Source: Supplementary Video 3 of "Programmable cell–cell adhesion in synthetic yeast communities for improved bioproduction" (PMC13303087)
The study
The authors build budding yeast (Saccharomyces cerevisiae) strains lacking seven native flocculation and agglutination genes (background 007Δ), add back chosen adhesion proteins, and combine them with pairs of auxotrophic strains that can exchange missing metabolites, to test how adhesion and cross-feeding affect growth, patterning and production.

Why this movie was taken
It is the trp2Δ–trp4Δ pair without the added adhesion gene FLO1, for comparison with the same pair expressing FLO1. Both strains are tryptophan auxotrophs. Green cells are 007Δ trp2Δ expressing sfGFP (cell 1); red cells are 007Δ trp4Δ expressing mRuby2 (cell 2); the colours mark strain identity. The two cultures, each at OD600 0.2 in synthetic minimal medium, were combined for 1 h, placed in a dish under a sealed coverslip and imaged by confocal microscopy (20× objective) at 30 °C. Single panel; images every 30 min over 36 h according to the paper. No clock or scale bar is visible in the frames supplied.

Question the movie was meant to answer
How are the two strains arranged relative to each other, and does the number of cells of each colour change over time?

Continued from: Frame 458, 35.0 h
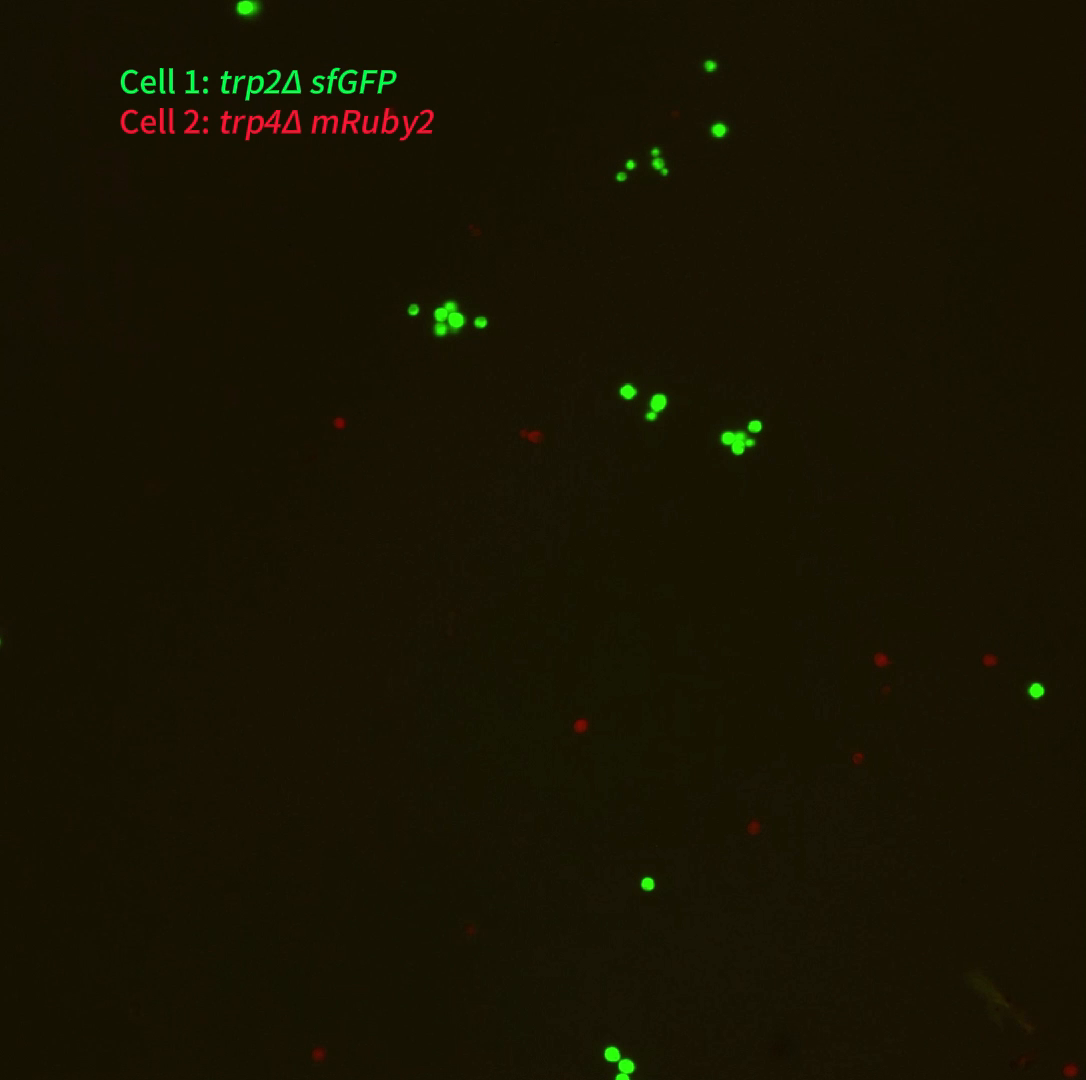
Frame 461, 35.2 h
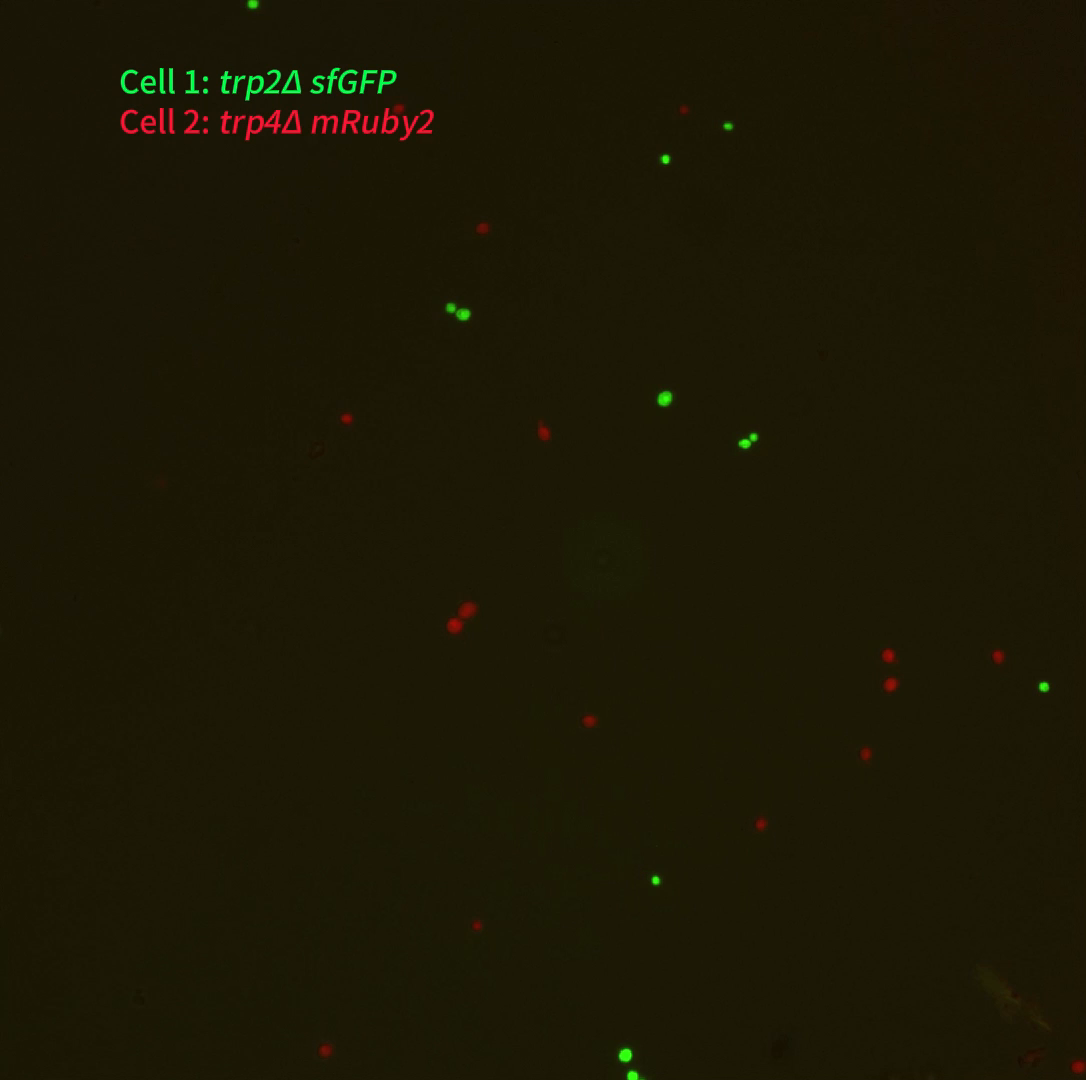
Neither strain lost cells or recovered here. The movie has returned to its starting image: ruptured trp4Δ cells cannot regain their cytoplasm while trp2Δ daughters vanish, so the 35.2 h label is not real elapsed time.

Set against the last true image, the community's growth was one-sided. The trp2Δ strain went from about 12 cell bodies to roughly 27, buds included, and its summed sfGFP rose nearly fourfold, so protein and cell size increased more than number. The trp4Δ strain fell from about 16 to about nine clear bodies plus faint remnants, and most survivors ended dimmer; its one clearly growing bud was lost with its mother. Isolated trp2Δ cells that never visibly budded also ended larger and brighter. They made protein, which needs tryptophan, without visibly passing Start, though focus and glow exaggerate their size.

This fits limited anthranilate supply with little tryptophan returned. Stored tryptophan could explain the first round of budding in either strain, but less easily growth lasting the whole recording. Division left trp2Δ cells in loose same-strain patches; without FLO1, the partners never visibly joined.

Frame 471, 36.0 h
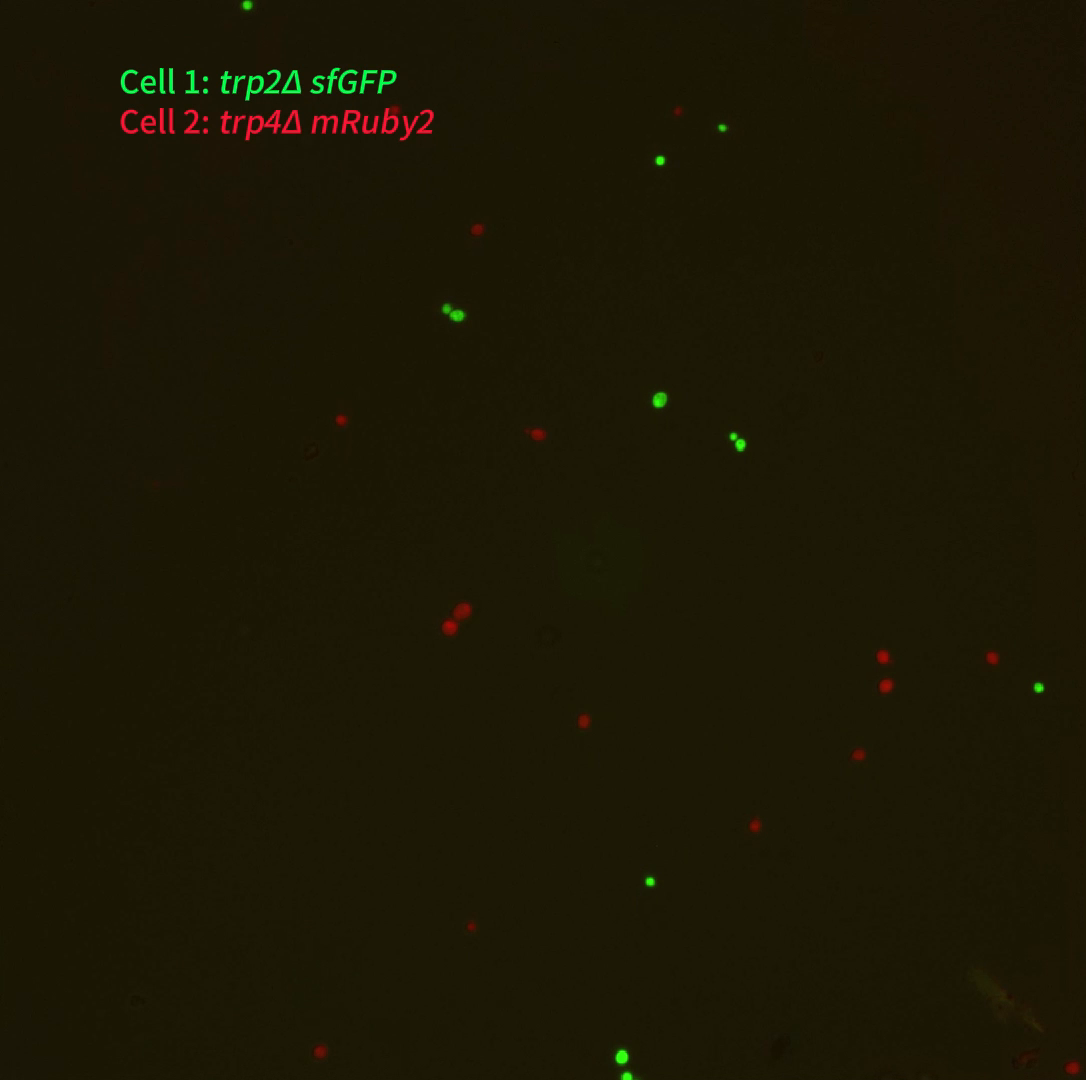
The community shows no new growth or death here, because the movie is replaying its opening: the sparse starting set of trp2Δ and trp4Δ cells is back, without later daughters or ruptured cells. The 36.0 h label is therefore not the community's true endpoint; the final state is still the one described for 35.0 h.

The replay sharpens the early reading. The trp2Δ pair and the tapered trp4Δ cell make the quarter turn I noted at 2.1 h between the first and second images, just as the whole field shifts. A fluid or mechanical nudge to loosely settled cells is therefore a good explanation, although images half an hour apart cannot show whether the turn was sudden. The pair's larger body turns with the small one, supporting a mother and bud joined by shared wall. The turn comes sooner after this restart because the opening image is not held as long as in the first showing, which confirms that the early labels run ahead of real time and that the first trp2Δ buds appeared within an ordinary lag.

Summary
Each strain lacks one step of tryptophan synthesis: trp4Δ can supply anthranilate, while trp2Δ can finish the pathway and might return tryptophan. Without native flocculins or FLO1, any exchange must cross shared medium. The file holds 73 images, matching one every 30 min for 36 h, but keeps the first on screen until the 2.1 h label, so early labels run almost 2 h ahead. Larger trp2Δ cells bud after about 1.5–2 h of imaging (3.1–3.5 h labels), an ordinary lag. Daughters separate between about 11.3 and 17.2 h, with several mothers rebudding. Division then stops apart from one new bud near 31–32 h, but growth does not: trp2Δ cells keep enlarging and their summed sfGFP rises nearly fourfold overall. One trp4Δ cell grows a bud from about 4 h, then loses mRuby2 with it near 6.3 h, as does one of two large touching cells; the other follows by 9.0 h. Two more fail from 25.8 h. This one-sided growth fits limited anthranilate supply with little tryptophan returned; carried-over tryptophan may explain the first buds. From 35.2 h the movie replays its opening.

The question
The strains stay separate: no lasting contact between them is visible, and division leaves trp2Δ cells in loose same-strain patches beside scattered trp4Δ cells. Numbers do change. The trp2Δ strain rises from about 12 bodies to roughly 27, buds included, mostly by 17.2 h; the trp4Δ strain falls from about 16 to about nine clear bodies plus faint remnants. The 0.0, 4.4, 16.2 and 25.6 h frames show this, with 35.0 h as the endpoint. The movie answers arrangement and direction of change clearly for one sparse field, but exact counts only partly, because dim or overlapping cells are missed. It does not show why growth differs. In the paper's companion movie with FLO1, trp2Δ multiplies far more while trp4Δ does not visibly expand; paired with met14Δ, trp4Δ divides repeatedly, so its failure here probably reflects missing tryptophan more than its marker.

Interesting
The trp2Δ cells uncouple growth from division. The largest holds one bud for about 27 h while it slowly brightens, and isolated cells enlarge without visible budding. Tryptophan may suffice for slow protein synthesis but not a full cycle, or light damage may block the cycle. The halt in division is clear and the growth well supported, though glow and saturation inflate size; the cause is uncertain. Z-stacks with septin and Whi5 reporters at lower light, trp2Δ alone as control, then added anthranilate or tryptophan, would separate these.

One trp4Δ cell grows a bud for about two hours and then bursts with it. Carried-over tryptophan probably paid for the bud; failure of a weakened wall or starvation death during growth are guesses. The bud and the loss are clear from one cell only. A viability dye and trp4Δ monocultures with and without tryptophan would test this.

Some trp4Δ cells lose mRuby2 suddenly, two in the same half hour, including both large touching cells over time. This could be starvation death, perhaps aggravated by anthranilate accumulation, which is speculative, or light damage. Rupture is likely; its cause is unknown. Varying light dose and osmotic support would help.

